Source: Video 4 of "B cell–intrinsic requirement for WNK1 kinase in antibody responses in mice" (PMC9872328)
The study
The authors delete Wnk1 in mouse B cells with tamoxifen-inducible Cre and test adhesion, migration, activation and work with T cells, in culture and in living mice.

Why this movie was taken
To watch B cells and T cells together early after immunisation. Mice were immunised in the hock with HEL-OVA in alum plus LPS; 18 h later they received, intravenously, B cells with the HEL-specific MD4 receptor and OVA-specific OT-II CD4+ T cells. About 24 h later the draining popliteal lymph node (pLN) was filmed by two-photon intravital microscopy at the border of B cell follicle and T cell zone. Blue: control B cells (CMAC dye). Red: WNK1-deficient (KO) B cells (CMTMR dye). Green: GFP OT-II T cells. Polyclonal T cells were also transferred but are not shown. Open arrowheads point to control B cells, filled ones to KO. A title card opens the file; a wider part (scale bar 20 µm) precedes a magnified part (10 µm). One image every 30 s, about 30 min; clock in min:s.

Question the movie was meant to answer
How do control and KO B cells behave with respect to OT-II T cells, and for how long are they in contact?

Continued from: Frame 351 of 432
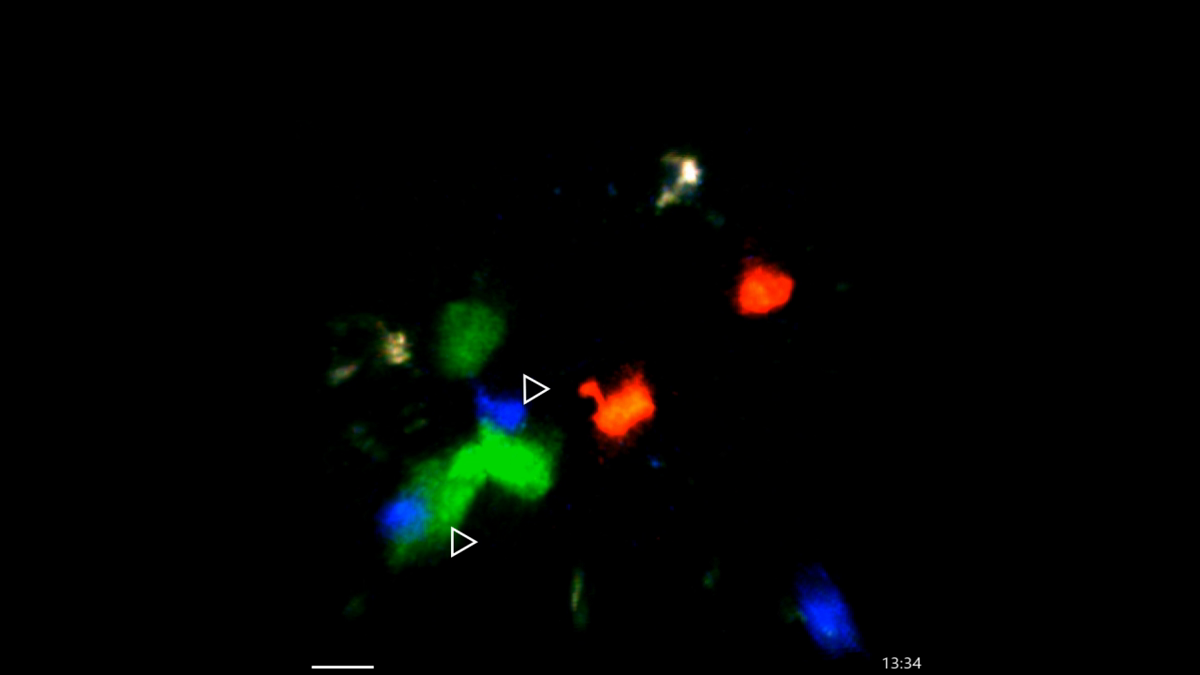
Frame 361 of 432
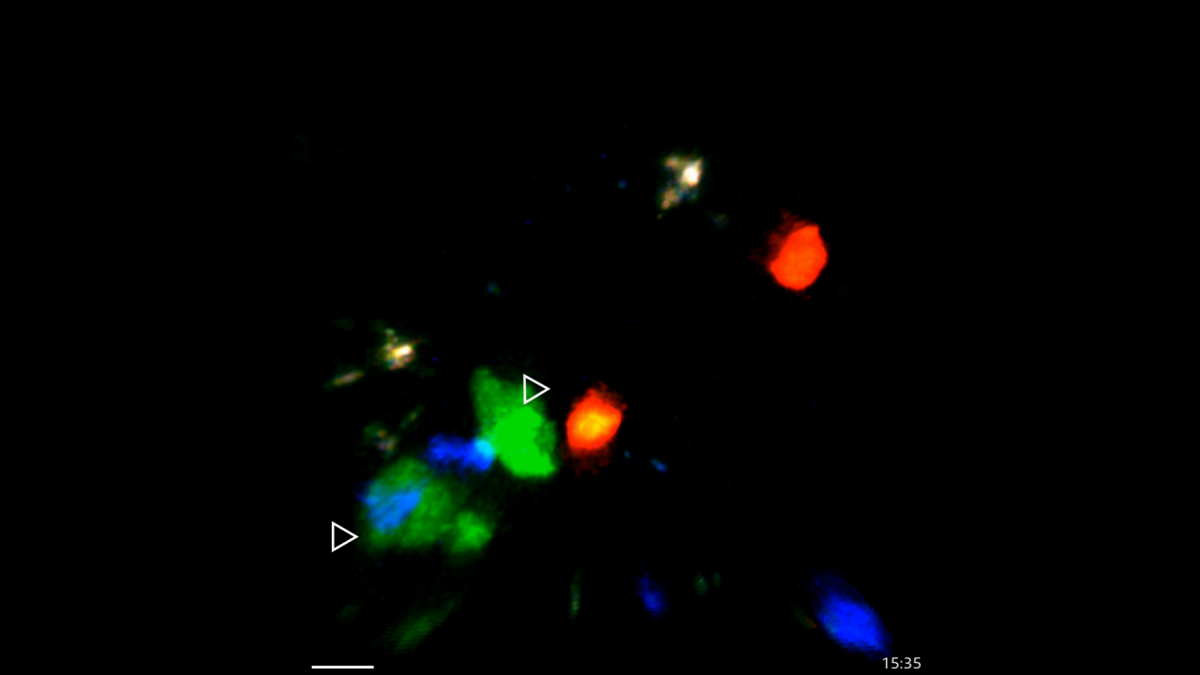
The second control B cell–T cell contact forms fully, and then the B cell slides on around its partner. The B cell overlaps the bright T cell almost completely by 14:34, emerges on the opposite flank at 15:05, and by 15:35 stretches toward the lower pair with only one end on the bright T cell. Adhesion is evidently strong enough to keep it there for over 2 min of overlap, about 4 min since first touch, while its cortex keeps crawling, so the stop signal I suggested is partial at best. The upper T cell moves down and joins the bright one.

The marked control B cell holds the lower T cell, overlapping it more broadly as that T cell separates from the bright one.

The former-partner KO B cell draws in its process, rounds up and shifts about 5 µm toward the T cells, whose near edge hardly moves, leaving only a narrow gap. The KO cell therefore closes most of the distance itself. The second KO cell also moves about 7–8 µm, away from them, so WNK1 loss has not abolished motility.

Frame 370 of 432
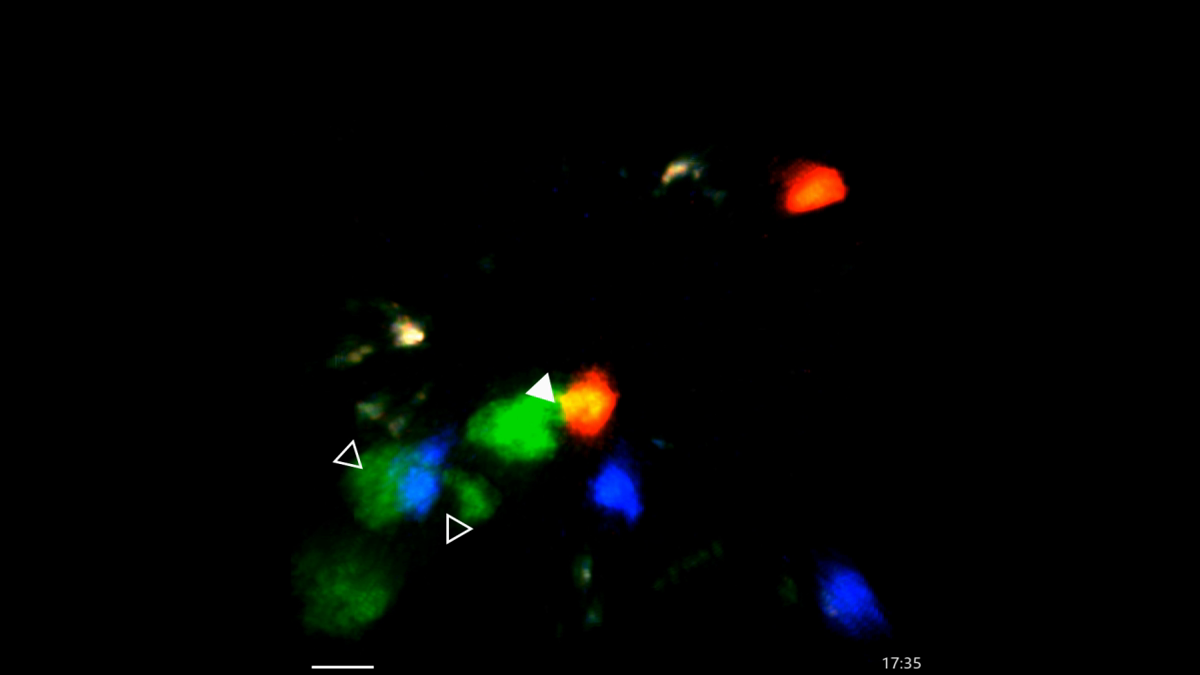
The KO B cell engages a T cell again, and this time the T cell makes the final approach. The bright T cell, possibly still two joined cells, elongates toward the nearly stationary KO cell and closes the last 2 µm or so. They touch by 16:05. Their overlap widens to about 4 µm by 17:05, consistent with membrane spreading as TCR and integrins engage, then narrows by 17:35, so the contact is not yet firmly stable.

Meanwhile a control B cell bridges two T cells, then gives up its end on the bright one between 16:35 and 17:05, about 5 min after first touching it. It joins the marked control cell on the lower T cell, where the two may compete for help. The small T cell pulls away, then returns to their flank.

The second KO cell travels about 11 µm in 2 min, weakening my earlier impression that it was slow. A roaming control B cell, probably the one that left the lower T cell earlier, covers about 18 µm toward the KO pair.

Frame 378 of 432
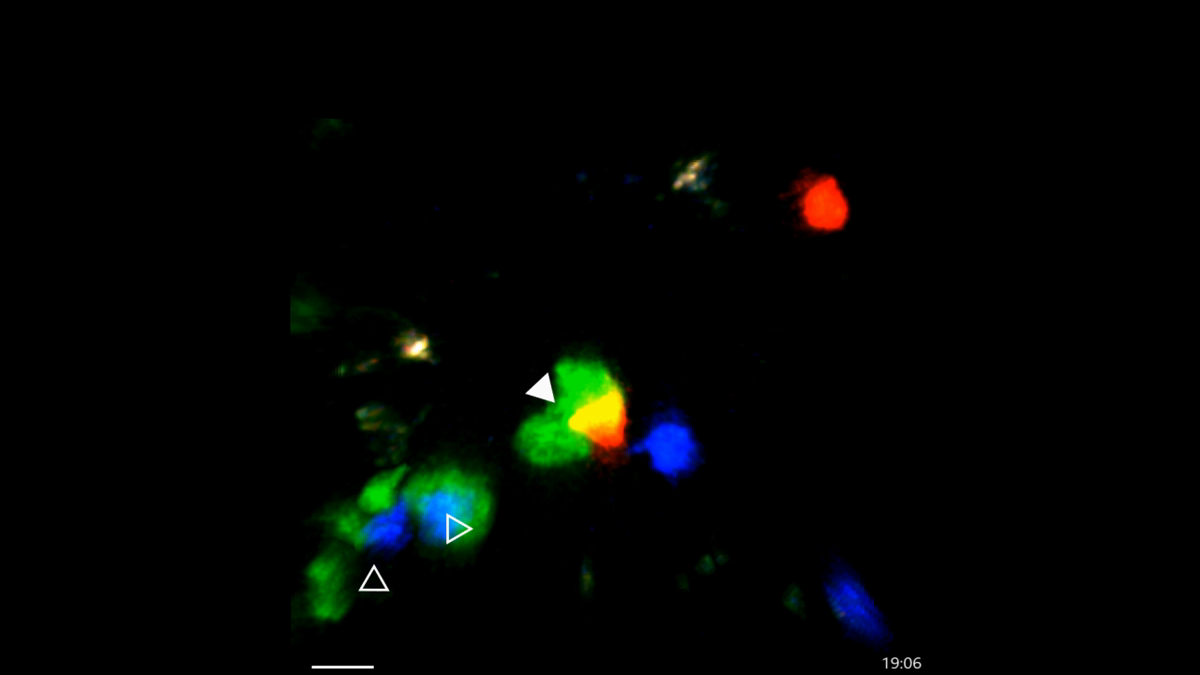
The KO B cell's contact with the bright T cell now broadens, so the narrowing at 17:35 was not the start of release. The T cell pushes a lobe past the B cell by 18:06 and spreads over its upper side. By 19:06 two GFP lobes embrace the KO cell, which has become wedge-shaped between them. They may be two T cells, or one bent around it. The KO cell shifts only about 3–4 µm, so T cell crawling probably builds most of this interface. WNK1 loss does not prevent broad contact, although depth overlap may exaggerate its area.

A roaming control B cell reaches the KO cell's underside with a process at 18:36, then withdraws to a narrow gap by 19:06, without obvious T cell contact.

The two control B cells that shared the lower T cell separate. One now overlaps a round T cell about 14 µm wide; the other lies among smaller T cell profiles, so competition for one helper may have eased. Crowding at 18:06 leaves it unclear which pair is the original.

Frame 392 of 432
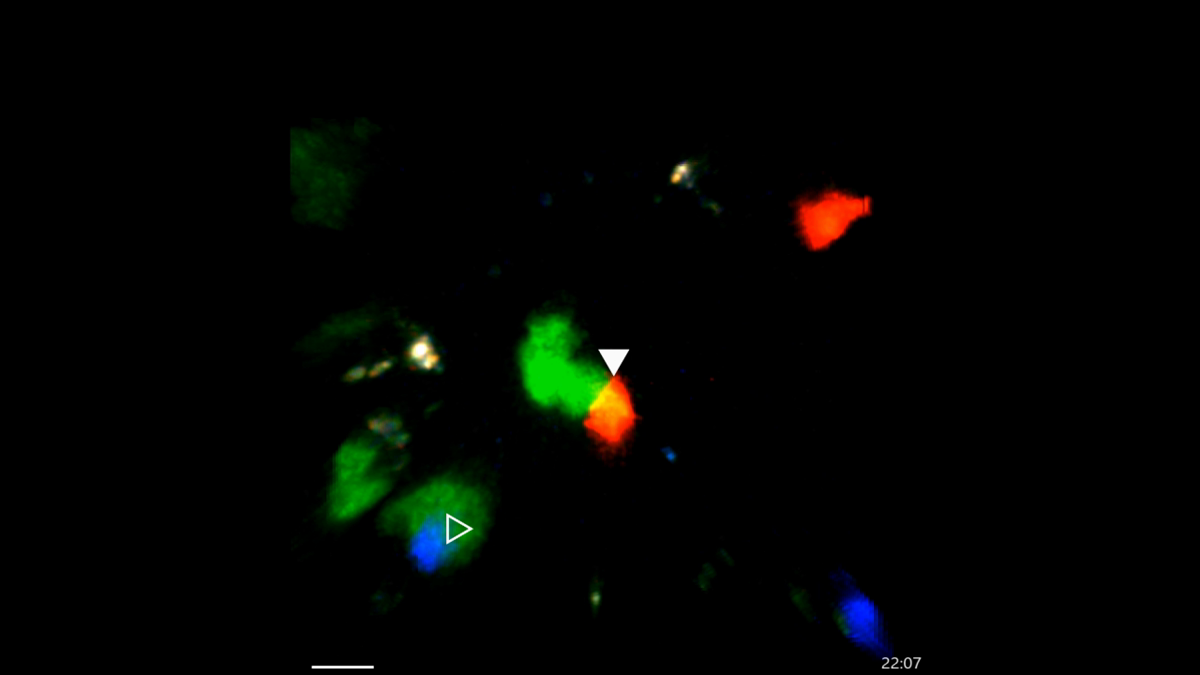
The T cell now withdraws most of its body from the KO B cell but stays attached. By 19:36 its two lobes draw into one compact mass, most likely two overlapping T cells, since a dimmer T cell had joined the bright one before the contact began. Nearly half of the KO cell stays overlapped until about 21:06. Then the GFP mass stretches away, leaving a short arm on the B cell's upper side at 22:07. The contact has lasted about 6 min. The KO cell shifts only about 2 µm, so T cell motility probably loads the interface while TCR and integrin bonds still resist.

The control B cell on the round T cell slides about 6 µm to the lower flank but keeps its partner. The other marked control cell overlaps a small T cell until 20:06, elongates and crawls off; in the wider view it then runs alongside another small T cell until about 22:07. Control contacts therefore also differ in lifetime, and one B cell can pass from helper to helper. The roaming control cell crawls away from the KO pair, then fades, probably by changing depth.

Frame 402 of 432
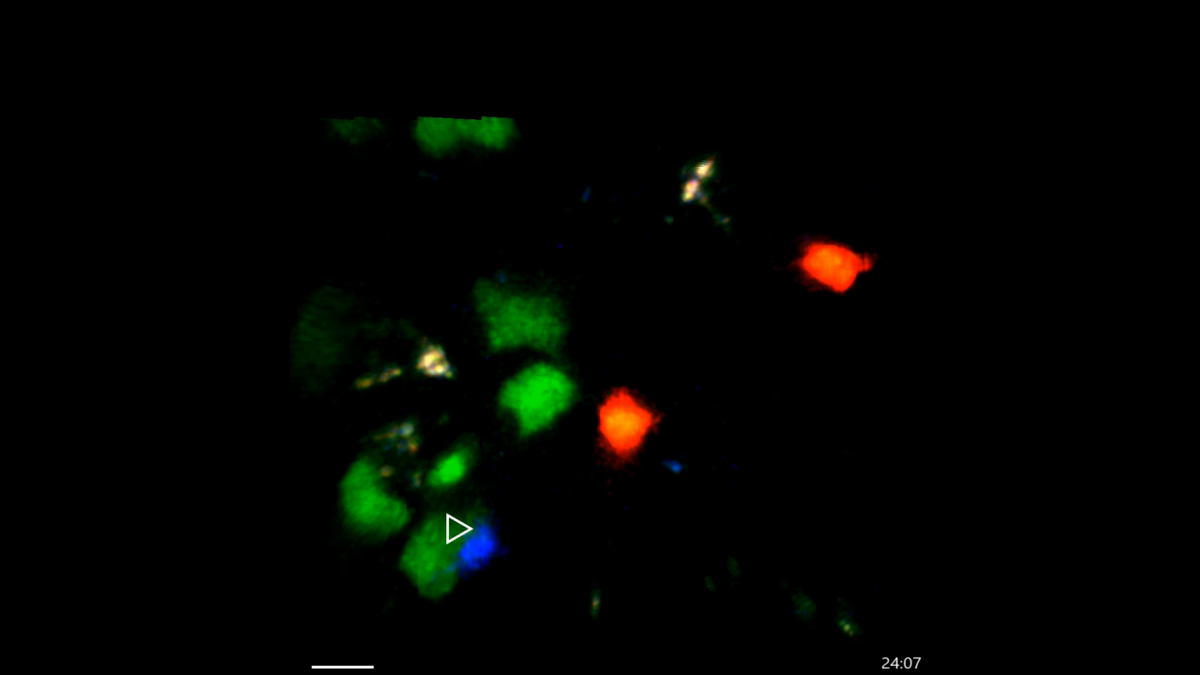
The KO B cell loses its T cell for the second time. The interface shrinks to the tip of the T cell by 23:07, perhaps a faint strand remains at 23:37, and about 4–5 µm separates them by 24:07, so this contact lasted roughly 7 min. The KO cell rounds up and moves little beyond tissue drift, which nearby autofluorescent cells share, while the T cell retracts and becomes compact. T cell withdrawal therefore probably broke the remaining bonds, though weaker B cell adhesion or antigen presentation could have made that easier. The GFP-positive mass also splits into two cells, confirming that two T cells had overlapped there.

The control B cell keeps its partner while crossing about 8 µm to the opposite flank, stretching into a thin band, then rounding up with a narrow trailing contact. This fits adhesion being renewed at new sites as old ones release. A small T cell emerges beside the pair without taking the B cell.

The second KO cell still crawls, unpartnered.

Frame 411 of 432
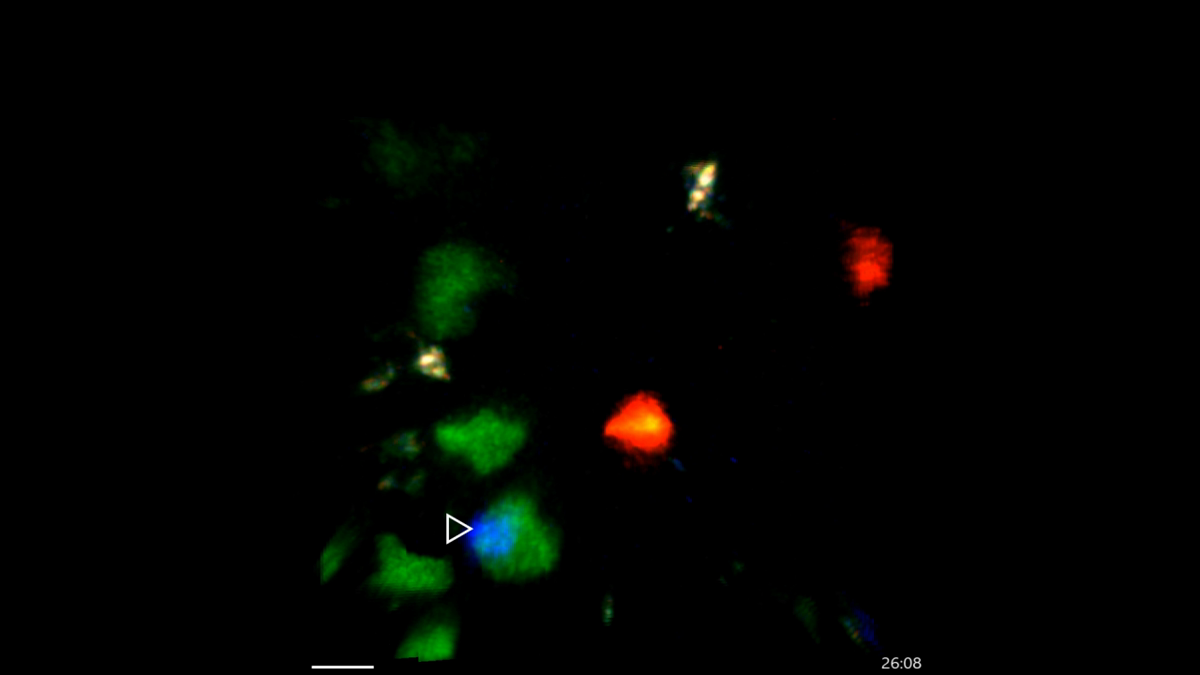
The control B cell and its T cell trade sides again without separating, but now the T cell does most of the travelling. It crawls about 13 µm past the B cell, which shifts only about 3 µm, so the B cell goes from one flank through full overlap at 25:38 to the opposite flank by 26:08. This strengthens the view of a mobile interface, probably maintained as new TCR and LFA-1 bonds form while older ones release, although depth overlap hides its true area.

The bright T cell that left the KO B cell keeps withdrawing, widening their gap from about 4 to 12 µm, and comes close to the control pair. This supports my identification of that pair's later neighbour in the wider view. The KO cell forms a blunt point toward the departing T cell but does not follow, shifting only 2–3 µm the other way. The second KO cell moves about 6 µm and dims, probably changing depth, still unpartnered.

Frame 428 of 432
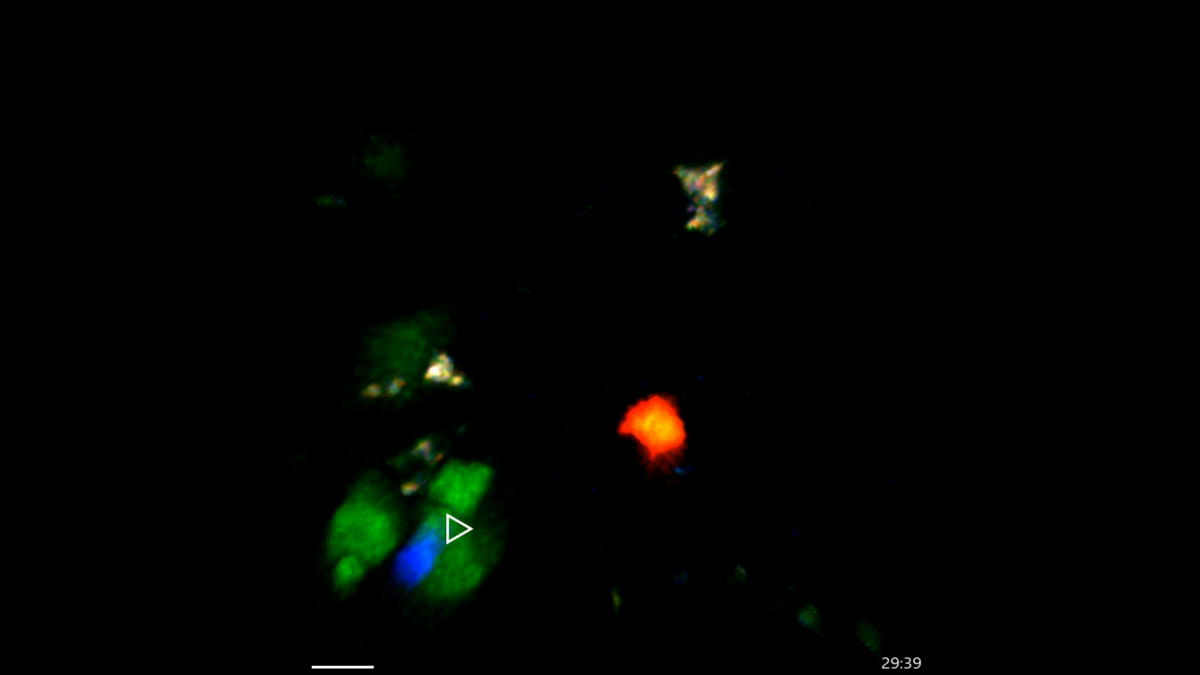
The control B cell and its T cell now migrate as a conjugate. Both move about 10–12 µm in the same direction in 3.5 min, well beyond tissue drift, with the B cell on the leading side. This matches the mobile, B cell-led pairs described for MD4 B cells and OT-II T cells at this border, which can last tens of minutes to hours (PMC8528402), although imaging alone cannot show which cell generates the traction. The B cell slims and elongates while staying along its partner's flank, so adhesion is probably renewed while both cortices crawl. This contact is clear for over 10 min and probably lasts the whole film, with identity uncertain during crowding.

The bright T cell that left the KO cell reaches the pair by about 27:08 and presses against its T cell without breaking it; other T cells come close.

The KO B cell remains unpartnered for over 5 min, pushing blunt and thin processes toward the T cells without following. The second KO cell leaves the magnified view, but the wider one shows it dim and still alone to the end. With one KO cell seen in contact, its shorter contacts (about 10 and 7 min) remain only suggestive of weaker retention.

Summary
Antigen-engaged MD4 B cells can present OVA peptide to OT-II T cells at the follicle–T zone border. In the same MD4/OT-II system, cognate pairs there are known to be mobile yet stable for tens of minutes to hours, with the B cell leading (PMC8528402). Here both genotypes reach T cells, and contacts are mobile and vary widely in lifetime. The magnified part replays the wider view; their scale bars disagree about 1.4-fold, so distances are approximate. One KO B cell starts with a small T cell, which slides behind it and detaches at about 10–10.5 min. The KO cell then moves about 5 µm toward a bright T cell, which touches it by 16:05, spreads around it by 19:06, withdraws from 21:06 and is clear by 24:07. The KO cell then stays alone to the end. A second KO cell is never seen paired, and a third is alone for the 3 min it is visible.

A control B cell slides around its T cell, probably for the whole film, although crowding around 11:34 and 18:06 makes its identity uncertain. From about 26:08 the pair migrates together, B cell leading. Another control–T cell pair near the edge travels together for at least 5.5 min before leaving the field. Other control cells keep a T cell for about 1–5 min and move on, sometimes straight to another.

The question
Partly answered. Both genotypes form contacts with OT-II T cells, so WNK1 is not strictly required for meeting or binding one. The followed KO cell has two contacts, about 10 min (already under way at time zero) and 7 min (frames 286–342 and 363–402). The marked control cell stays paired clearly for over 10 min and probably for about 30 min (frames 67–202 and 378–428). This suggests shorter KO contacts, but several control contacts are shorter still. One KO cell with contacts, depth overlap, uncertain identities and contacts cut off by the film's start, end or edge prevent a comparison of durations, frequency or T cell help.

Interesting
First, T cell withdrawal appears to end both KO contacts, while the KO cell extends processes toward departing T cells but does not follow. It can crawl, as its 5 µm approach shows. In the companion movie (Video 3) a tracked KO cell likewise loops over a small area while control cells travel far, and it keeps a passing T cell for only about 3 min. T cells lacking WNK1 migrate poorly and adhere more strongly through integrins (PMC10700356). Poor following would fit the first effect, whereas stronger adhesion alone would predict longer contacts, which are not seen here. Confidence is low to moderate, with so few cells. Tracking many pairs in 3D, with dyes swapped and ICAM-1 or peptide–MHC levels measured, would test this.

Second, the control pair stays together while its interface moves around both cells, and neighbouring T cells press in without breaking it. Adhesion may be renewed as old bonds release. I am fairly confident of the movement, less of the mechanism. LFA-1 and TCR reporters, or acute LFA-1 blockade, would test it.

Third, one control B cell appears to visit helpers in series: a dim T cell (about 8:30–11:00), the bright T cell (11:34–16:35), the lower T cell, then small T cells until about 22:07. Early help may be gathered from several T cells as well as from one lasting partner. Confidence is moderate, because identity is unsure around 18:06. Photoconverting single B cells and imaging T cell calcium would show which contacts signal. GFP-channel signal inside B cells is no evidence of exchange: it is similar in the KO cell when alone before and after its second contact, and also present in unpaired KO and control cells, so it is most likely spillover.

